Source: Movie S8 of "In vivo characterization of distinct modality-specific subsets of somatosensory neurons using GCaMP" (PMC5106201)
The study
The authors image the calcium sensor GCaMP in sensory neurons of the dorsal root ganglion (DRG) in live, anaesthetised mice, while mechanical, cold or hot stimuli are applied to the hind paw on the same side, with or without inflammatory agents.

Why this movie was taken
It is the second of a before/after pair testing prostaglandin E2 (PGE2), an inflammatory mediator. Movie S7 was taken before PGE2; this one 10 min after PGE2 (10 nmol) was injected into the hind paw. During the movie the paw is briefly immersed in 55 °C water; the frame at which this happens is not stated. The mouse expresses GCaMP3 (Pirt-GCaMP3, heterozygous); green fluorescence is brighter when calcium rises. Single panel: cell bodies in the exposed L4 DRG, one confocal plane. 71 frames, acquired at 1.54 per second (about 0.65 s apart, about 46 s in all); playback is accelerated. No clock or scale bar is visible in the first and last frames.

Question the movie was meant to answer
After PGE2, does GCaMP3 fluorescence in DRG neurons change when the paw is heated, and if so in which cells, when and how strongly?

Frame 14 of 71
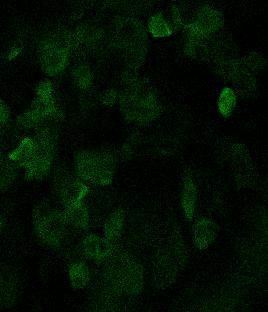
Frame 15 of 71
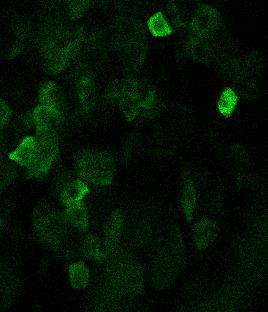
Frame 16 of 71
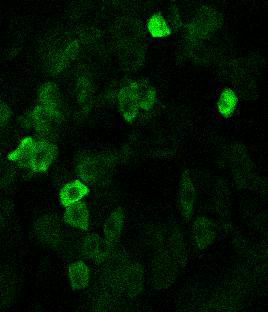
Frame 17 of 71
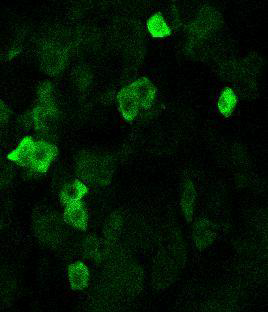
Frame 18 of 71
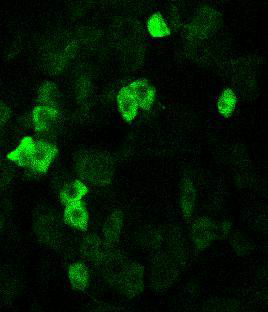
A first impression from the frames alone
First on, last off: the earliest heat responders are the last to recover, and the later recruits include the first to finish. The oval and compact somata are clearly up at frames 14-15 and are the last to reach rest (compact about frame 50, oval only in the last frames). The small soma lower down reaches half-maximum last (about frame 19) and is at rest by frame 33. The soma touching the ring-like cell and the outer central soma also start later and are at rest by frame 39. Nested onsets and offsets are expected if all endings see one skin-temperature envelope that rises and falls, with each ending firing only while the skin is above its own threshold. If so, order in time ranks the thresholds. A larger calcium load clearing more slowly in strong responders would give the same pattern, so the threshold reading is inference.

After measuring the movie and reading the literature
First two heat-responding neurons are last to recover
In one mouse given an inflammatory agent, the two sensory neurons that lit up first when the paw was dipped in hot water were among the last to fade, but across all ten responding cells the link is loose and its cause is untested.

Ten neurons in this field brighten when the paw is heated after PGE2. The first reader saw that the earliest are the last to recover and suggested that each ending fires only while the skin is above its own threshold.

The tests that would decide this cannot be run here: skin temperature, immersion times and receptive fields are not recorded. The one test that could be run only half agrees. Fig. 6B shows this same field and marks which cells already responded to heat before PGE2. Those three (compact, oval, ring) start before all seven recruits (exact p=0.017), but they do not recover significantly later (p=0.13 at 20% decay, 0.52 at half-decay).

The extremes are as described. Oval and compact reach half-rise at frames 14.2 and 14.8 and fall to 20% at 62 and 45; the small lower soma reaches half-rise at 18.1 and 20% at 27. The rule is looser: 35 of 45 pairs are nested at 20% decay, but 19 of 28 without oval and compact, and 15 of 28, chance, at half-decay. The ring cell is early on and early off. Oval reaches half-decay before compact and is last only in its tail.

In S5 and S6 the trend appears on some measures when clearly heat-locked cells are selected, and mostly fades when only recovered cells are kept. It is absent as a trend in S7.

Before PGE2 the oval follows compact by 1.7 frames; afterwards it leads, and its tail outlasts compact's. Both ends flip in this pair only, 1 of 3 pairs among the authors' basally responsive cells, and not at half-decay.

The cause is untested. A load-only account is disfavoured because decay from one brightness level takes 25 frames in oval and 3 in the small soma, though cell-specific buffering would fit. Cooling through thresholds sits badly with the paper's application bar, about 28 s by my measurement, with mean responses nearly at rest by its end; S8's own immersion time is unknown. Immersion order and ending depth (PMC4671062) could also rank cells.

I favour differing heat drive and response duration, loosely coupled, at about 50%. Fig. 6D already shows slower mean decline in basally responsive cells, and PMC12222022 reports heat responses graded in duration and cell-selective PGE2 sensitisation. What remains new is the single-cell start order in one field and one reordered pair, which is of modest interest.

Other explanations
1. Nested thresholds on one rising and falling skin temperature (15%). For: the sign of the correlation, and earlier onset in the 3 basally responsive cells. Against: ring cell, half-decay order, chance-level nesting without two cells, application bar. Untested directly.

2. Larger load clears more slowly (10%). For: peak against late recovery rho 0.41-0.55; the paper mentions slow GCaMP3 off-kinetics. Against: oval outlasts the brighter compact in the tail; decay from a common level differs 3 to 25 frames. Cell-specific buffering is not excluded and could produce this difference.

3. Immersion geometry: first skin in is last out (10%). Fields unmapped; untestable here.

4. Small sample, focus wobble, drift and measure choice (15%). For: dependence on two cells and on the tail measure; three wobbling cells; late drift. Against: oval and compact are steady (baseline SD 1% of peak or less), and the seven steady cells give rho -0.36 to -0.67.

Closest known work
Nearest opened: PMC12222022 (passages). In vivo trigeminal GCaMP: PEP-class heat responses graded in magnitude and duration with temperature; PGE2 sensitises selected C-nociceptor classes to heat. Same: duration follows heat drive, and PGE2 effects are cell-selective. Differs: 4 s stimulation window, cheek; no onset-against-offset order in passages read.

PMC5106201 (source; passages and figures opened): population version of the slower decline in basally responsive cells.
PMC4671062 (passages): first-spike latency depends on threshold and ending depth, so depth confounds the ranking; no recovery order in passages read.
PMC2949725 (passages): CFA lowers C-polymodal heat threshold (41.7 to about 38 °C); some silent fibres may gain heat sensitivity; single fibres.
PMC2910000 (passages): rat trigeminal units, heat thresholds by heating rate.
PMC5117853 (abstract opening only): inflammatory soup, mechanical tests.

What is left as new: only the single-cell timing order in one field (the 3 basally responsive cells start before the 7 recruits) and one pair whose order changes.

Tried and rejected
- 3-SD onset: too coarse (frames 13-15 for all). 3-SD recovery gave rho -0.90 but depends on baseline noise.
- Claim that previously responsive cells recover later in S8: withdrawn. Not significant under the authors' grouping (p=0.13-0.52), nor under any of three other groupings (20% decay p=0.059-0.108).
- Onset-offset trend inside each group: not significant (-0.62 and -0.21).
- Load-only clearance: disfavoured by decay from a common level, not excluded.
- S7 gain correction with control cells did not change the pair orders; S7 controls dip about 20% near frames 40-47 (focus), so S7 tails are uncertain.
- Repeated frames: none.

